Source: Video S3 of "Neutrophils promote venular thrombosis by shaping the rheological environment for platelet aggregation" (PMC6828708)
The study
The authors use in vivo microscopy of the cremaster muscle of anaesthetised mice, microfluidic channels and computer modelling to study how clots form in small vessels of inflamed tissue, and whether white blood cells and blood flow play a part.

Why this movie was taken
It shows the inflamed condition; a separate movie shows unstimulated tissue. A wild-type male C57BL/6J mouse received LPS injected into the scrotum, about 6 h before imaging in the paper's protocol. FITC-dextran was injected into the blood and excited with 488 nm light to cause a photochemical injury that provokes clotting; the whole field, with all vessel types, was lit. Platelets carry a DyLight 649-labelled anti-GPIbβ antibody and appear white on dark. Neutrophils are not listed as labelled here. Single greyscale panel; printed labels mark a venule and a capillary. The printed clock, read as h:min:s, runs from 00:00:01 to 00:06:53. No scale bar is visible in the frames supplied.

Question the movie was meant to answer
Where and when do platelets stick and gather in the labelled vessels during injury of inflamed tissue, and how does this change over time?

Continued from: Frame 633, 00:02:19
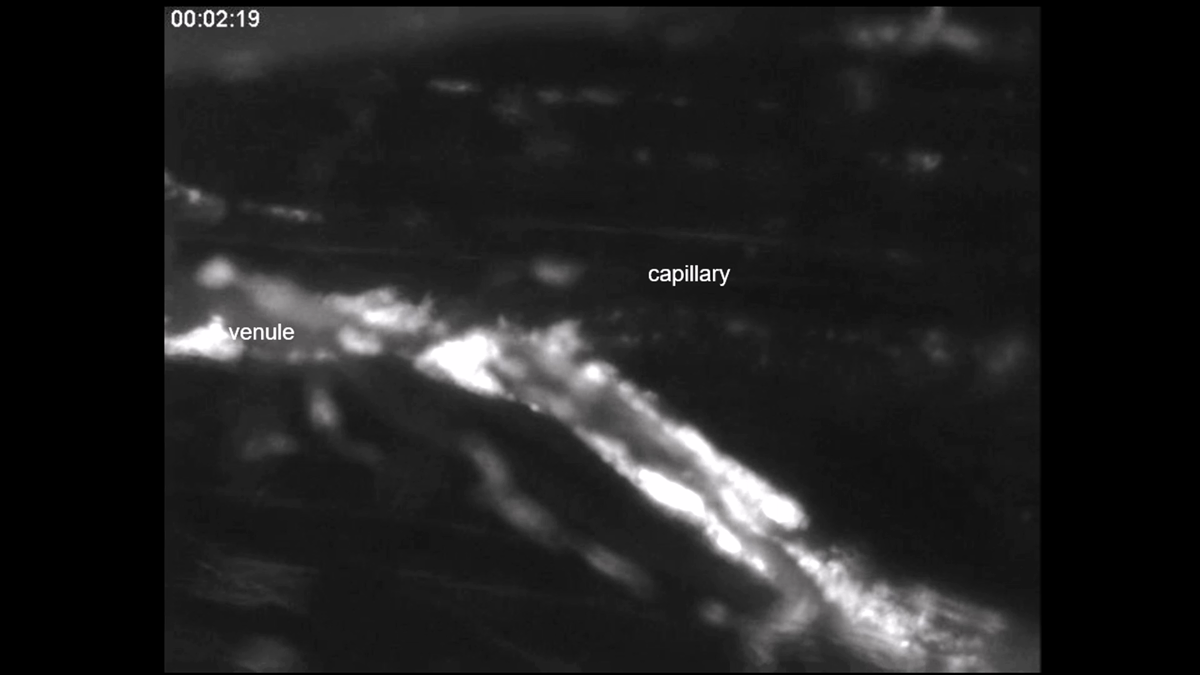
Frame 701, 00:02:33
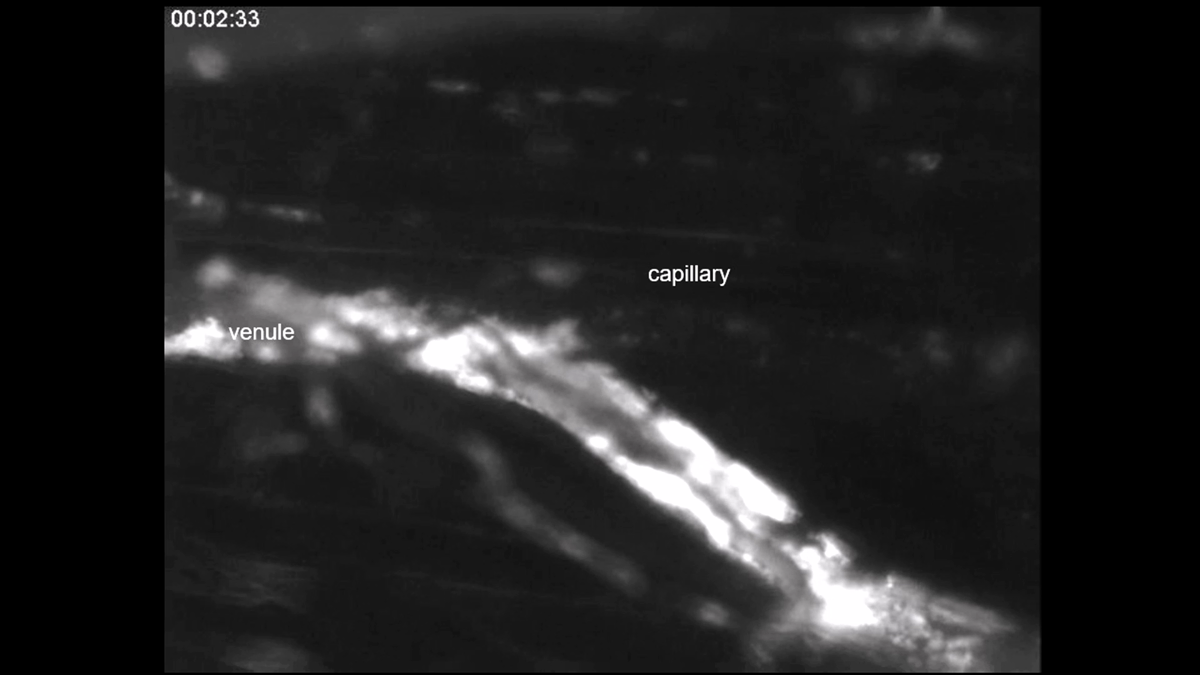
Platelets are now piling up at the upstream junction, where fine branches feed the venule, while the wall deposits turn from loose linings into dense bodies. At the junction, the scattered, streaky platelets began to condense by about 144 s and formed a solid mass by 153 s; a new ragged cluster now bridges much of the gap to the capillary-side deposit. This probably combines platelet delivery from the branches with αIIbβ3-driven contraction.

Downstream, two far-wall clumps fused into one long body, and the opposite deposit thickened into the lumen while its rear end slipped slightly forward. A compact clump slid along the capillary-side wall to the ragged deposit near the bend and appears to have joined it. The bend mass became looser in outline, and the smaller clump ahead moved farther toward the venule label. This continued one-way transport suggests that the venule is still perfused through its narrowed channel, although flow itself is not labelled.

A broad, glowing structure at the field's edge, probably a larger vessel out of focus, is also taking part: a platelet clump that had stayed almost in place there brightened by 153 s and started to slide the same way as the venule's aggregates. The capillary clumps farther back again changed little.

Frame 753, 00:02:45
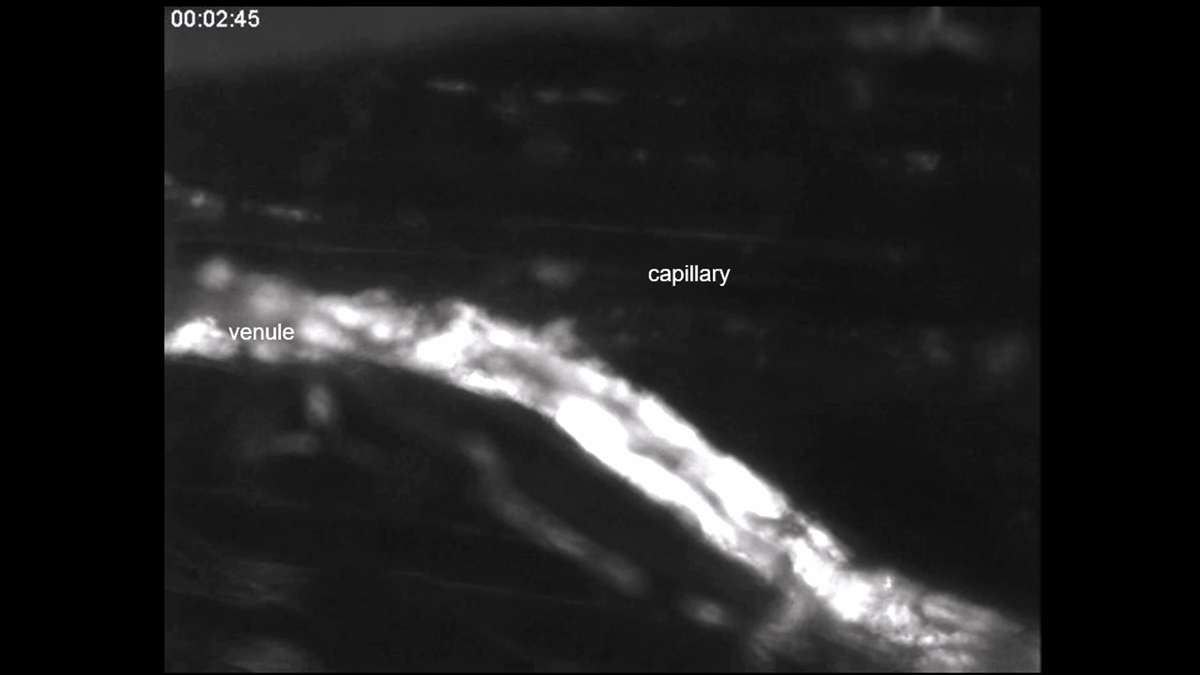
The junction mass has broken loose and travelled down the venule as an embolus, so aggregates made upstream are feeding the deposits below. From about 154 s, its platelets moved from the branch mouth onto the venule's far wall, and by 162 s they formed a bulky body there, with looser platelets left at the junction. Between 162 and 165 s the far-wall deposit surged downstream: its broad front now sits well ahead of its old position, while the wall near the junction is barer. The embolus probably joined this deposit and helped push it, or added enough drag to break its wall bonds.

The fast final step after a slower slide fits pressure building behind a partial obstruction, then adhesive failure; flow itself is unlabelled. The channel nearly closed beside the passing mass, then partly reappeared, so any blockage there was brief. The opposite deposit stayed better anchored, while clumps also gathered near the venule label. The upstream capillary clumps still did not move.

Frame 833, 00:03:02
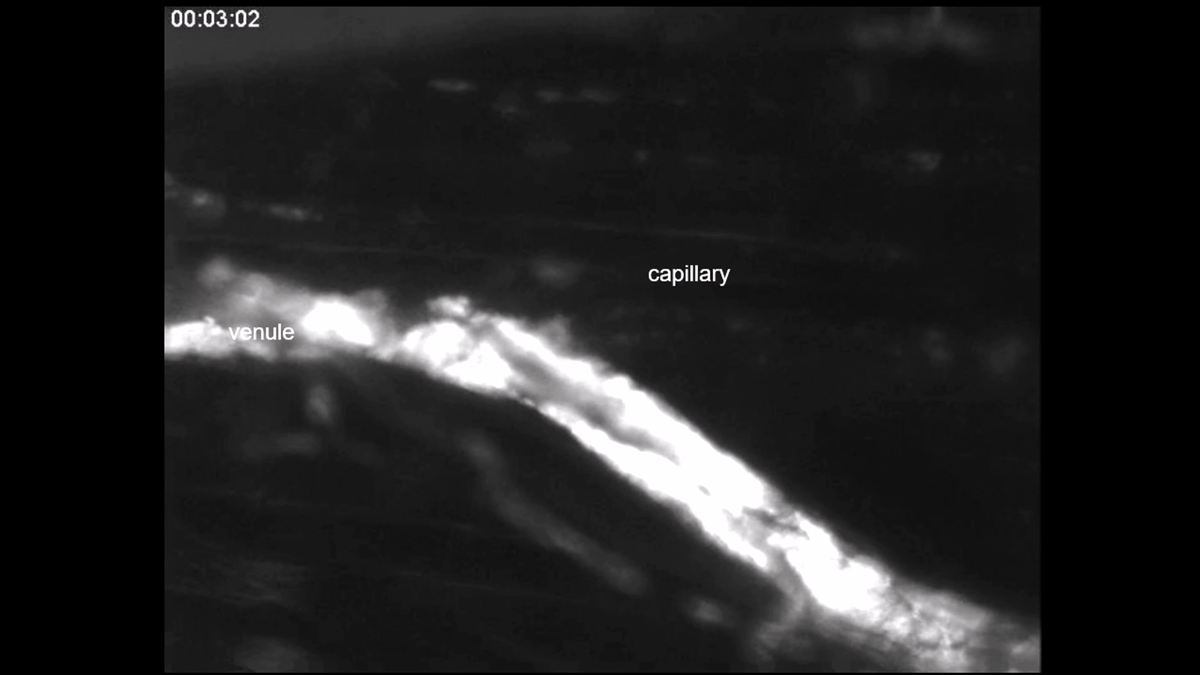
The venule has shed its largest embolus so far, then begun rebuilding almost at once. The front of the far-wall deposit tore free and by 167 s had reached the bend, where it filled nearly the whole lumen. By 170 s it had gone, leaving a thinner far-wall band and a reopened channel. Such rapid clearance suggests that pressure behind the plug broke its wall bonds, and that the venule was still perfused. A dense clump then appeared near the venule label and stayed, perhaps a fragment of the embolus or an older clump pushed forward; the rest probably passed downstream out of view.

Over the next 12 s, changes were slower. Platelets on the capillary-side wall consolidated into a smoother, nearly continuous layer, the bend deposit became denser, and the junction cluster condensed again into a solid mass. The junction therefore seems to be a recurring growth site, probably through fresh platelet delivery and αIIbβ3-driven contraction. The capillary clumps beyond the label remained fixed. Capillary aggregates did travel earlier, so shedding is not unique to the venule, but nothing of this size has left a capillary.

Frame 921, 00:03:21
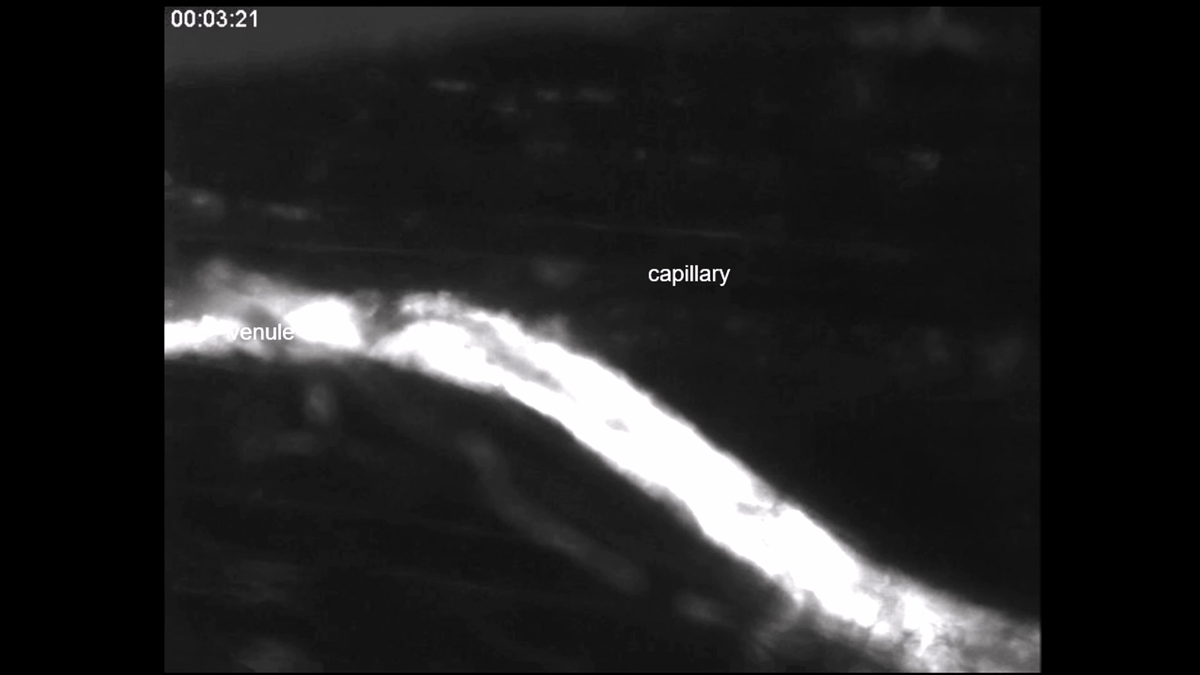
The venule is now filling in, as platelets from its two wall deposits meet across the lumen. The reopened channel closed gradually, starting upstream: the deposits bridged just downstream of the junction by about 185 s, the remaining slit shortened toward the bend, and by 195 s part of it had been cut off as a small pocket. By 201 s only a short, narrow channel near the bend, traces of that pocket and a small gap beside the junction mass remain. The junction mass has largely merged with the far-wall deposit, and that deposit is now continuous with the bend mass.

No large piece broke away during these 19 s, unlike the earlier shedding. Probably, slower flow reduces drag and washes away less ADP and thrombin, so added platelets stay; unlabelled fibrin may also strengthen the mass. Complete blockage is not proven, because the saturated signal and platelets above or below the focal plane could hide narrow channels. The clump near the venule label shifted only slightly, and the capillary clumps stayed fixed.

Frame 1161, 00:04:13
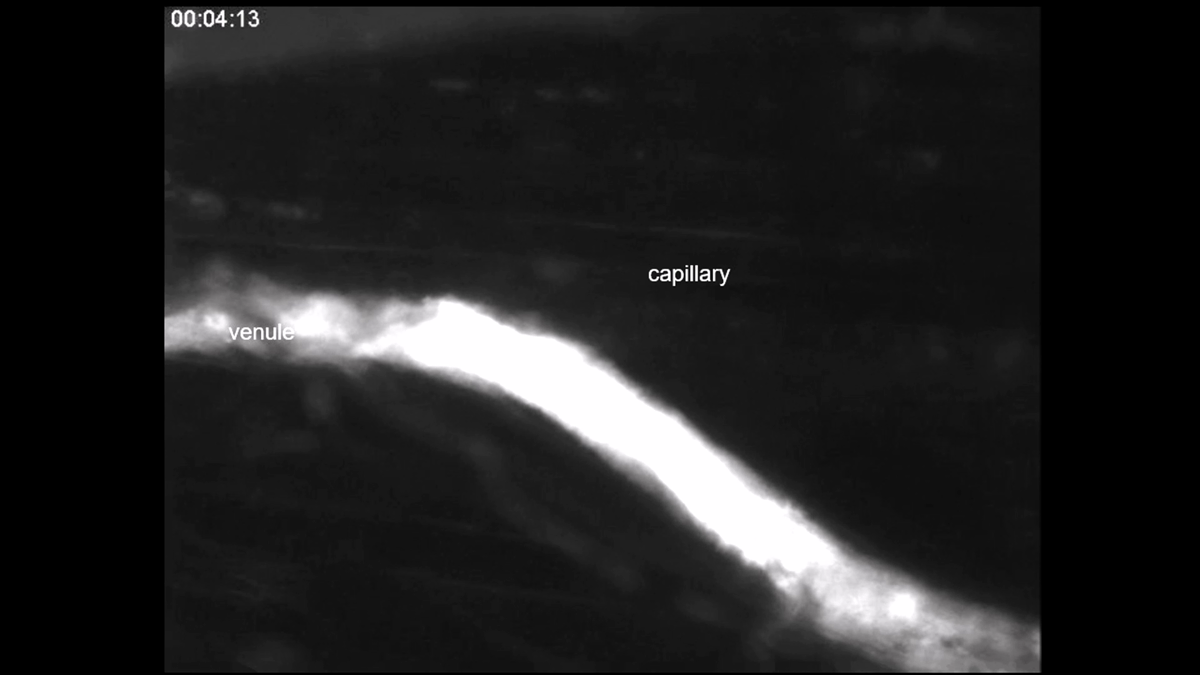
The venule's wall deposits have fused into one platelet plug that appears to span the lumen from the upstream junction to just past the bend. The remaining channel closed toward the bend: most of it was gone by about 209 s, a slit persisted at the bend's capillary-side wall at 218 s, and no gap was visible by 227 s. After that the plug held its place, with no embolus leaving it. This stability fits weak or absent flow and tighter αIIbβ3-fibrinogen links, perhaps with unlabelled fibrin, although a hidden channel remains possible.

The two ends behaved differently. Platelet signal faded upstream at the junction and in the clump near the venule label, while fainter material filled the gap between that clump and the plug. Clot contraction or platelet loss could contribute, but the capillary clumps also dimmed, so bleaching or a focus shift is likely involved. Those capillary clumps stayed in place without growing into comparable plugs.

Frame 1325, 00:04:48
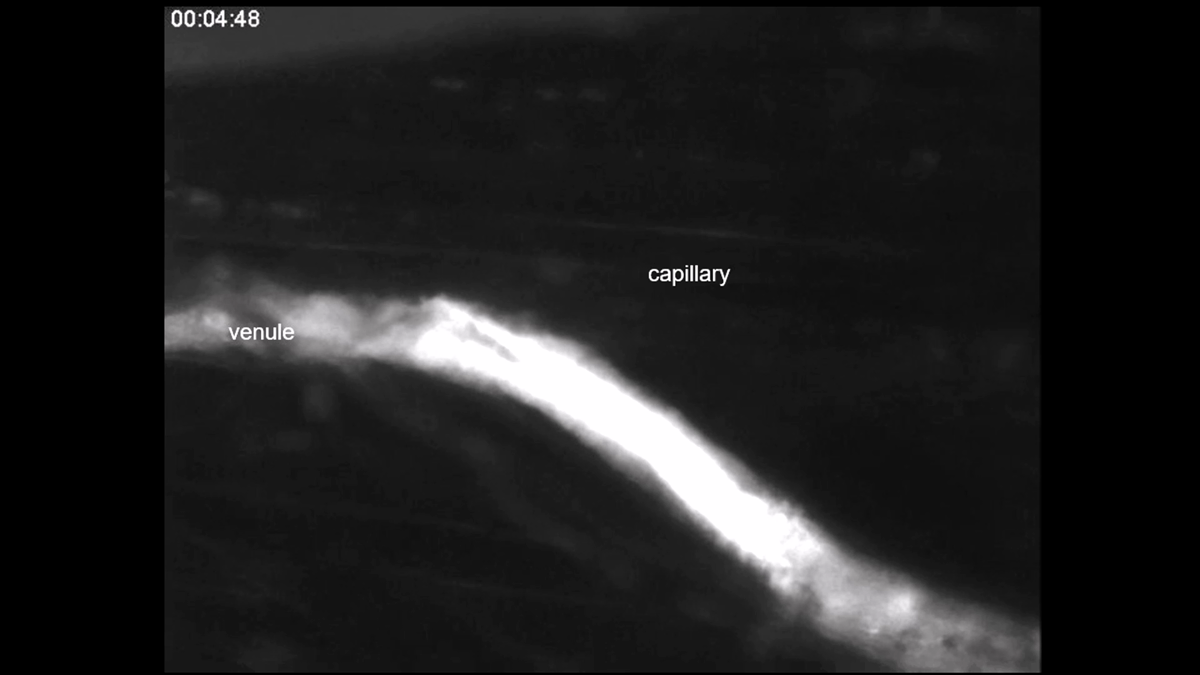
The platelet plug is holding its place across the venule and releases no visible embolus, so it now behaves as a stable occlusion rather than a growing thrombus. Its outline hardly moves for 35 s, while platelet signal falls gradually in the plug and in the looser material at both ends. The fixed capillary clumps had already faded almost to background. The larger vessel at the field's edge, where circulating platelets are continually replaced, keeps its glow, so the lighting has not weakened; photobleaching of trapped, constantly lit platelets is the simplest reading, though some platelet loss cannot be excluded.

At the bend, a narrow platelet-poor cleft emerges inside the plug near its capillary-side wall, faintly by about 276 s and clearly by 288 s. It lies close to where the last slit disappeared, so I may have been wrong to read that slit as fully filled: glare from saturated platelets could have hidden it. Contraction through αIIbβ3 and actomyosin could also be opening it. The cleft has no visible outlet and nothing passes along it, so it does not show restored flow; it may hold trapped plasma, red cells or unlabelled fibrin.

In the larger vessel, a small platelet clump slid in the direction of the venule's earlier emboli between about 266 and 279 s and then went out of view, so that vessel is probably still perfused.

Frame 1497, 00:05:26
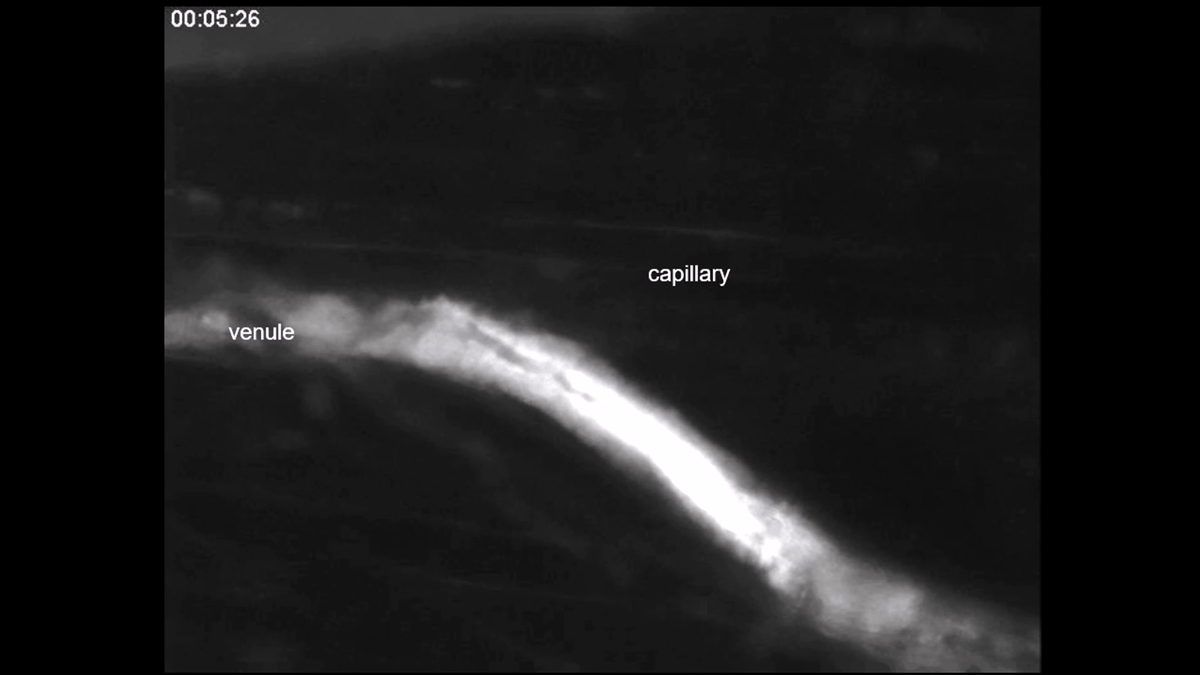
The plug still spans the venule without shedding an embolus, but its interior now looks like two apposed wall deposits rather than one uniform mass. The cleft near the bend becomes sharper and longer, and by about 306 s a second platelet-poor gap appears just upstream, along the same line. Both lie along the course where the last channel narrowed, and the upstream one may be the remnant of the pocket cut off earlier. My earlier statement that the deposits had completely fused by 227 s therefore looks too strong.

The gaps emerge while platelet signal falls across the plug and the looser material at its ends, and the plug's outline barely moves. Photobleaching lowering the saturated glare is thus the simplest explanation; αIIbβ3-actomyosin contraction could be widening the seam slightly. Nothing visibly moves through the gaps and they do not join into an open path, so they are not evidence of recanalization. Trapped red cells, leukocytes or fibrin could fill them, all unlabelled here. The capillary clumps are too faint to show further change.

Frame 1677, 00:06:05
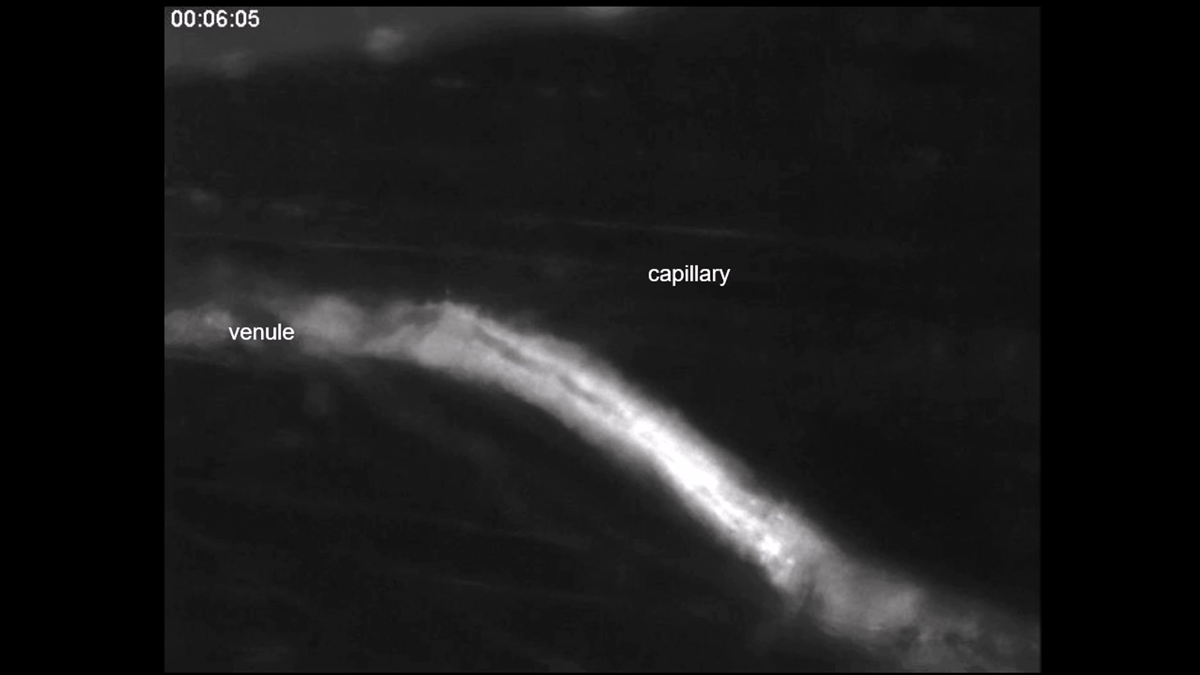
The occluding plug remains mechanically stable: its outline and wall attachments hold for another 39 s, and no embolus leaves it. Its platelet signal keeps falling gradually, so the saturated upstream core now shows uneven, streaky texture. The two platelet-poor gaps form a nearly continuous seam, and fainter dark lines extend along the same axis toward the junction. This further supports two packed wall deposits pressed together, revealed mainly by photobleaching, with slight contraction possible. No material visibly moves along the seam, so I still see no sign of recanalization.

The larger vessel at the field's edge is catching platelets again, as it did earlier. A rounded GPIbβ-positive clump becomes visible by about 351 s, grows clearer, and creeps less than half a venule width by 365 s, in the direction the venule's emboli travelled. It may be a platelet aggregate creeping along a still-perfused wall, or platelets carried on an unlabelled leukocyte. Platelets therefore probably remain mobile there, while the faint fixed clumps in the labelled capillary hardly change.

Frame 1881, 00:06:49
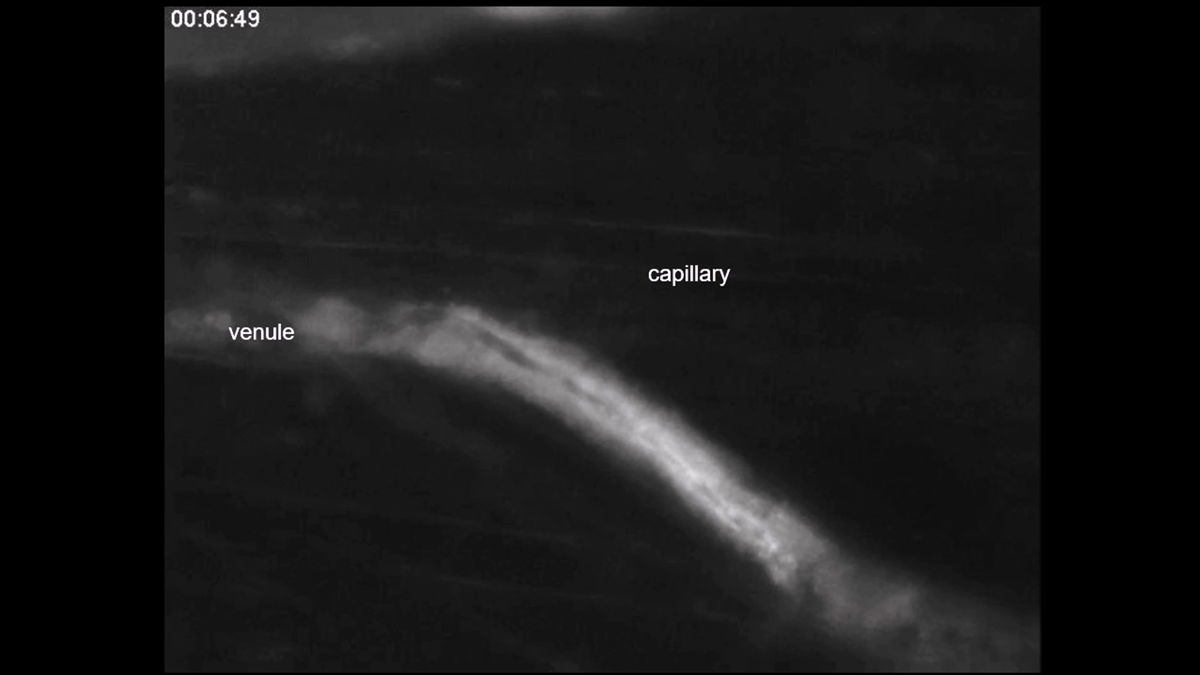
The occluding plug stays mechanically stable while platelets in the larger vessel at the field's edge still accumulate and move. There, the GPIbβ-positive clump shifts only a little until about 379 s, creeps forward by 387 s, then travels faster and appears compact and very bright at 395 s; by about 399 s it has gone. Its direction matches the venule's earlier emboli. This fits wall bonds failing under drag, so that vessel is probably still perfused; the brightening could mean added platelets, compaction or better focus. A second deposit nearby, cut off by the field's edge, lengthens and brightens even as the plug dims, so platelets are probably still being recruited there. A fainter clump has since collected on the wall that the first one left.

The venule's plug keeps its outline and sheds nothing. Continued dimming, mostly photobleaching, makes the seam clearer and its upstream part easier to trace, but nothing visibly passes along it. The venule therefore holds the only plug that can still be followed; the labelled capillary region and the packed fine vessel across the venule have faded too far to tell whether they remain blocked.

